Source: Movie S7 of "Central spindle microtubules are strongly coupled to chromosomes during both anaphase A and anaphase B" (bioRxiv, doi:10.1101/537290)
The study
The authors examine microtubules of the central spindle, the region between separating chromosomes, in anaphase of human mitotic spindles and C. elegans mitotic and female meiotic spindles. They use live imaging, photobleaching or photoconversion, femtosecond laser ablation and electron tomography to ask how these microtubules relate to chromosome movement.

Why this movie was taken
It is the laser-ablation experiment on the female meiotic spindle, which has no centrosomes. A wild-type C. elegans oocyte is filmed inside the uterus of a mounted adult during anaphase. Green is GFP::tubulin (microtubules); magenta is mCherry::histone (chromosomes). At t = 0 s a near-infrared femtosecond laser cuts the microtubules between the two chromosome sets; the stated meiotic cut size is 6 µm long by 2 µm deep. Single panel, single-plane spinning disk confocal, 40 frames about 2 s apart; the printed clock runs from -8 to 70 s relative to the cut. Image size 22 × 22 µm. Whether this is meiosis I or II is not stated.

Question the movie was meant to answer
How do the chromosomes and the microtubules between them behave before and after the laser cut?

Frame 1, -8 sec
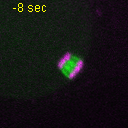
A *C. elegans* oocyte is segregating its chromosomes on a small spindle built without centrosomes. mCherry::histone marks two chromosome sets and GFP::tubulin marks the microtubules between them. In these oocytes, other work shows that the spindle shortens and turns end-on to the cortex before anaphase, then loses most of its polar microtubules while an array assembles and lengthens between the chromosomes. The outer set goes into a polar body and the inner set stays in the egg.

This spindle is already in anaphase. The sets form two parallel plates, each about 3 µm long and roughly 2.5 µm apart centre to centre. Tubulin fills the gap, brightest midway, perhaps where microtubules overlap or are densest, and is barely detectable on the outer, poleward faces. The axis points toward the oocyte edge, where the faint cytoplasmic tubulin ends, so the outer plate is probably the one bound for the polar body.

With so little microtubule signal outside the plates, pulling from the poles seems an unlikely main force, though a single plane could miss sparse microtubules. The cut tests this. If the central microtubules push, severing them should stall separation or let the sets move together; if they restrain outside pulling, the sets should spring apart.

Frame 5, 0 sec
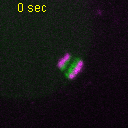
The laser has just severed a central spindle that was actively separating its chromosomes. In the 8 s before the cut the sets moved apart from about 2.6 to 2.7 µm, nearly 1 µm per minute, with a continuous microtubule array between them. At 0 s a tubulin-poor gap runs parallel to the plates, slightly nearer the inner set, with GFP::tubulin there down to about a third of its earlier level. It leaves a thin, dim strip of microtubules along the inner set and a broader one along the outer set.

The remaining tubulin is also dimmer, so the array holds only a little more than half its earlier signal. The new microtubule ends may already be losing subunits, since exposed plus ends typically shrink within seconds, but bleaching around the cut could contribute; one frame cannot fully distinguish cutting from bleaching.

The plates are still about 2.7 µm apart, without an immediate outward spring. That gives no sign so far of strong outside pulling held back by the central microtubules. Because the sets were advancing before the cut, a stall or approach in the next seconds would be a real response.

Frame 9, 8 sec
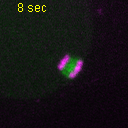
The oocyte's chromosome sets reverse and draw together after the cut, even as microtubules refill the gap between them. Spacing falls from about 2.7 to 2.5 µm by 8 s, fastest between 2 and 4 s, where before the cut it had been growing. Most of the approach comes from the inner set, which also swings sideways by about 0.3 µm; the outer set hardly moves, so the spindle axis turns by several degrees.

The tubulin-poor gap is still visible at 2 s, is nearly gone as a dip by 4 s, and by 8 s microtubules again span from plate to plate. The array is far from restored: tubulin in the cut zone is only about 60% of its earlier level. Local regrowth, new nucleation or sliding of surviving microtubules could fill so short a distance, and so could ordinary exchange of bleached subunits, which in metaphase meiotic spindles has a half-time near 5 s [PMC8225387].

Bleaching alone would not be expected to reverse the chromosomes, so the cut probably removed mechanical support. Approach without any outward spring argues against strong outside pulling restrained by the central array and fits microtubules that prop or push the sets apart. A tilt of the spindle out of the plane could also shorten the apparent spacing, but would have to reach roughly 25° to account for all of it.

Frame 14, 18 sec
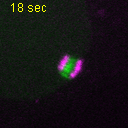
The oocyte keeps adding tubulin to its central spindle, and the chromosome sets stop approaching but do not yet separate. Spacing reaches its minimum, just under 2.5 µm, at about 10 to 12 s and then holds there through 18 s. At the speed seen before the cut the sets would have gained more than 0.1 µm over these ten seconds, so this is a true stall.

Through 16 s GFP::tubulin brightens mainly in the inner half, where the cut had been, while the outer half changes little; the two halves become about equal. Microtubules are probably still growing or nucleating in the damaged zone. Turnover that swaps bleached tubulin for fluorescent subunits would look similar, so brightness alone does not measure how much polymer was rebuilt. At 18 s the array appears pressed against the inner set, but the tubulin-marked cytoplasmic edge shifts the same way in that frame, so movement between the two colour exposures is the likelier cause.

The halt in the approach suggests that the array is again propping the sets apart. Spanning the gap seems not to be enough for separation; the new microtubules may first need crosslinking, or more growth or sliding. The poleward faces still show little tubulin, so there is no sign of outside pulling taking over.

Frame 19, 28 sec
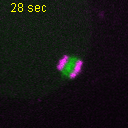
The chromosome sets are separating again, now that a continuous microtubule array lies between them. Their centre-to-centre spacing grows steadily from about 2.5 to 2.6 µm, roughly 0.9 µm per minute, which matches the speed before the cut. The sets have not yet regained the 2.7 µm they had reached when the laser fired. The inner set does the moving, while the outer set stays almost still.

The central array lengthens with the gap and stays in contact with both plates. By 20 s its tubulin is again balanced between the two halves and densest near the middle, so the apparent crowding toward the inner set at 18 s did not last. Total tubulin in the array rises only slightly, to about 70% of its level before the cut, so the original amount of polymer may not be needed for normal speed, although lingering bleaching makes that comparison loose.

Separation following repair, with tubulin still barely detectable on the poleward faces, supports outward pushing by the central spindle. Sliding and polymer growth could each supply that push, and these frames cannot distinguish them.

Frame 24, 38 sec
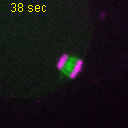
The oocyte continues to separate its chromosomes steadily on the repaired central spindle. Centre-to-centre spacing rises from about 2.6 to 2.8 µm, again at just over 0.9 µm per minute, and at about 34 s it passes the value reached when the laser fired. The cut therefore delayed anaphase by roughly half a minute rather than ending it.

The microtubule array lengthens with the gap without breaking or visibly detaching from either plate. Its GFP::tubulin stays densest near the middle, as before the cut. Antiparallel overlap may be re-forming there, giving crosslinkers and sliding motors something to act on, but new polymer or replacement of bleached subunits could produce the same pattern. Axial streaks along one flank are probably microtubule bundles, and a faint wisp of tubulin beside that flank suggests that a few microtubules splay out of the array.

Tubulin remains barely detectable on the poleward faces, so an array pushing from between the chromosomes is still the simplest explanation. The signal does not thin as the gap widens, suggesting that the oocyte adds polymer while the array elongates.

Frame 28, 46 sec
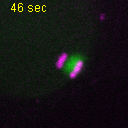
The oocyte keeps separating its chromosomes, with centre-to-centre spacing rising from about 2.8 to 3.0 µm, slightly faster than before. Through 44 s the central array spans the gap and reaches both plates, with tubulin densest midway and a distinct streak along one flank, probably a microtubule bundle. It lengthens with the gap without clearly dimming, as expected if polymer is added while microtubules slide or grow.

At 46 s the tubulin abruptly seems to leave the inner set and overlap the outer one. This is probably not detachment: the plates keep their positions and pace, while the array blurs and the tubulin-marked cytoplasmic edge seems to shift outward with it, suggesting that the oocyte or worm moved between the two colour exposures. A real release from the inner set would persist in later frames. Tubulin over the outer plate here is therefore not good evidence for new poleward microtubules, and the pushing interpretation stands.

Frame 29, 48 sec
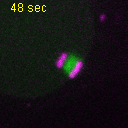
The inner chromosome set has not been released: within 2 s the central microtubule array again reaches almost to its inner face, and its blurred outline has sharpened. Real detachment should have persisted, and regrowth is unlikely to shift the whole array back while both plates stay still. The jump at 46 s is therefore best explained by the oocyte or worm moving between colour exposures. A faint histone-positive spot outside the oocyte also seems to have shifted, if it is the same object, which fits tissue movement.

Some tubulin still overlaps the outer plate more than the inner one. This may be leftover colour offset or microtubule ends reaching among the outer chromosomes; a later, steady frame could separate these.

The sets remain parallel at about 3.0 µm, with no measurable gain over these 2 s. With the array between them and little tubulin on their poleward faces, the pushing interpretation is unchanged.

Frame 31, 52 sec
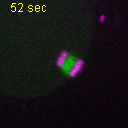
The oocyte keeps both chromosome sets linked by a continuous central array, and the remaining doubt from 48 s is now largely settled. GFP::tubulin no longer overlaps the outer plate. By 50 s it lies mostly between the two plates, and at 52 s it stops near their inner faces. The overlap was therefore probably leftover colour offset, not microtubules growing in among the outer chromosomes.

Both plates shift together by about 0.2 µm, mostly sideways to the spindle axis, which fits carriage of the whole spindle by oocyte or worm movement rather than anaphase force. A histone-positive spot outside the oocyte brightens over the same seconds, as if neighbouring tissue were moving into focus. The array now sits slightly toward one flank of the plates, so some of that motion probably still falls between colour exposures.

Plate spacing is about 3.0 µm, a gain of only about 0.05 µm but in line with the separation since about 18 s. The poleward faces still show little tubulin, leaving pushing from between the sets the simplest reading.

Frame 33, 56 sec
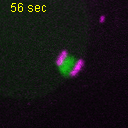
The oocyte's anaphase moves on briskly: the plates stay parallel and their centre-to-centre spacing goes from about 3.0 to 3.15 µm in 4 s. That is a clear step, at least as fast as the separation since repair, and it leaves the sets about 0.4 µm farther apart than just before the cut. The central array stays continuous and dense, with no sign of the cut zone reopening, so its repair looks stable under whatever load it carries.

By 56 s the tubulin sits closer to the inner set and toward one flank, leaving a narrow dim strip beside the outer set. The outer set probably has not been released, because the tubulin-marked cytoplasmic edge also lies farther inward than usual while the plates barely move. This again suggests motion between colour exposures, now roughly opposite to that at 46 s. A real loss of microtubules at the outer set would persist in later frames. The poleward faces still show little tubulin, so pushing from between the sets remains the simplest reading.

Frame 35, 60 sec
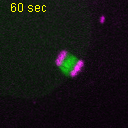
The outer chromosome set was not released: within 2 s the microtubule array again approaches its inner face, and by 60 s it sits squarely between both plates. The tubulin-marked cytoplasmic edge moves back outward with the array while the plates hardly shift, so the dim strip at 56 s is best explained by oocyte or worm movement between colour exposures, not by microtubules depolymerizing at the outer chromosomes.

The oocyte's chromosomes keep separating, with plate spacing rising from about 3.15 to 3.3 µm, faster than in the first half minute after repair. The array also gains tubulin signal as it lengthens, which fits added polymer, although steadier focus after the recent movement could contribute. GFP::tubulin is densest near the middle, with faint texture that may reflect microtubule bundles, and falls off toward both plates. That pattern would suit overlapping microtubules being slid or lengthened to push the sets apart, though overlap itself is not resolved here. The poleward faces still show little tubulin, so nothing new favours outside pulling.

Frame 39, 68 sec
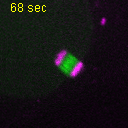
The oocyte keeps lengthening its repaired central spindle and moving the chromosome sets apart. Centre-to-centre spacing goes from about 3.3 to nearly 3.5 µm, roughly 1.4 µm per minute. The array stays in line with both plates and reaches their inner faces, with no further apparent detachment.

By 66 to 68 s GFP::tubulin shows faint streaks along the spindle axis, clearest on one flank. These are probably microtubule bundles, the arrangement expected if crosslinked microtubules slide or grow to push the plates, though individual microtubules and their overlaps are not resolved.

The repaired spindle has regained and now exceeds its original speed: the sets separated at about 0.9 µm per minute before the cut and again from 18 to 44 s, then at about 1.4 µm per minute. The rise may be the normal course of anaphase rather than an effect of the cut; an uncut spindle would be needed to tell. Total tubulin in the array has climbed to about 90% of its level before the cut while the array lengthens, so polymer is probably still being added.

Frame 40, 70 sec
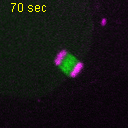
The oocyte's chromosome sets gain about another 0.05 µm in these last 2 s, in line with their recent pace. They stay parallel, about 3.5 µm apart, and the central microtubule array still reaches both inner faces. The axial streaks seen at 68 s are less distinct in the mottled tubulin, so they are only modest evidence for microtubule bundles.

Over the whole movie, the sets were separating before the cut, did not spring apart when the array was cut, and instead drew together by about 0.25 µm within 10 s. They stalled until about 18 s, then separated by about 1 µm after tubulin refilled the gap. With little tubulin ever seen on the poleward faces, outward pushing by the central spindle remains the best explanation. Other work agrees: ultraviolet cutting of the oocyte central spindle stopped segregation within seconds, while irradiation outside the spindle did not [PMC5684144].

The fast refilling limits the test, because the array was open for only a few seconds. Bleaching may have deepened the apparent gap, but would not by itself be expected to reverse the chromosomes. This one spindle cannot separate sliding from polymer growth.

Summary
The *C. elegans* oocyte separates its chromosomes on a spindle without centrosomes. GFP::tubulin marks a microtubule array between two chromosome sets and is barely detectable on their poleward faces.

From -8 s to the cut, the sets moved apart from about 2.6 to 2.7 µm, nearly 1 µm per minute. At 0 s the laser left a tubulin-poor gap slightly nearer the inner set. The sets did not spring apart; they drew together to just under 2.5 µm by 10 to 12 s and stalled until 18 s. The gap was nearly gone by 4 s and spanned by 8 s, though the array stayed dimmer than before. The sets then separated at about 0.9 µm per minute until 44 s, passing their spacing at the cut at about 34 s, and at about 1.4 µm per minute to reach 3.5 µm at 70 s. The array lengthened with them and gained tubulin signal, so the oocyte probably added polymer as microtubules grew or slid.

Apparent detachments at 46 and 56 s had largely reversed 2 to 4 s later, while the chromosomes kept their course. They, and an apparent crowding of tubulin against the inner set at 18 s, probably reflect tissue movement between colour exposures.

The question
This movie answers it well for one spindle. Before the cut (-8 to 0 s), a continuous array joined two parallel sets that were separating at nearly 1 µm per minute. After the cut, separation reversed: the sets approached by about 0.25 µm (0 to 10 s) and then held still (10 to 18 s), while tubulin refilled the gap within seconds. From 18 s, separation resumed at its earlier speed with an intact array, then quickened. This supports pushing by the central microtubules and argues against strong outside pulling restrained by them. It agrees with earlier ultraviolet cuts of the oocyte central spindle, which stopped segregation within seconds [PMC5684144]. Bleaching may contribute to the gap but would not be expected to reverse the chromosomes. A tilt out of the plane could explain part of the approach, and one spindle cannot separate sliding from growth.

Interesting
1. The inner set does most of the moving, both in the approach after the cut and in the separation. Between -8 and 70 s it shifts roughly 0.85 µm inward, while the outer set ends almost where it began. The cortex may block or anchor the outer set, so the array pushes mainly inward. Confidence is moderate, because the worm moves. Tracking both sets against a cortical membrane marker would test this.

2. The cut zone loses its visible gap within about 4 s, yet separation resumes only at about 18 s. Metaphase meiotic spindles exchange tubulin with a half-time near 5 s [PMC8225387], so rapid turnover could refill the gap before the new microtubules are crosslinked well enough to push. Confidence is high for the delay but low for its cause. Matched photobleaching without cutting, EB-protein comets, or electron tomography seconds after the cut would test it.

3. The spindle axis turns by about 10° in the 20 s after the cut, mainly because the inner set swings sideways by about 0.4 µm, and is back by 70 s. Uneven cutting might have let one flank yield until the array stiffened. Confidence is low, because worm movement could rotate the spindle. Sham-irradiated controls and deliberately one-sided cuts, imaged in three dimensions, would test it.

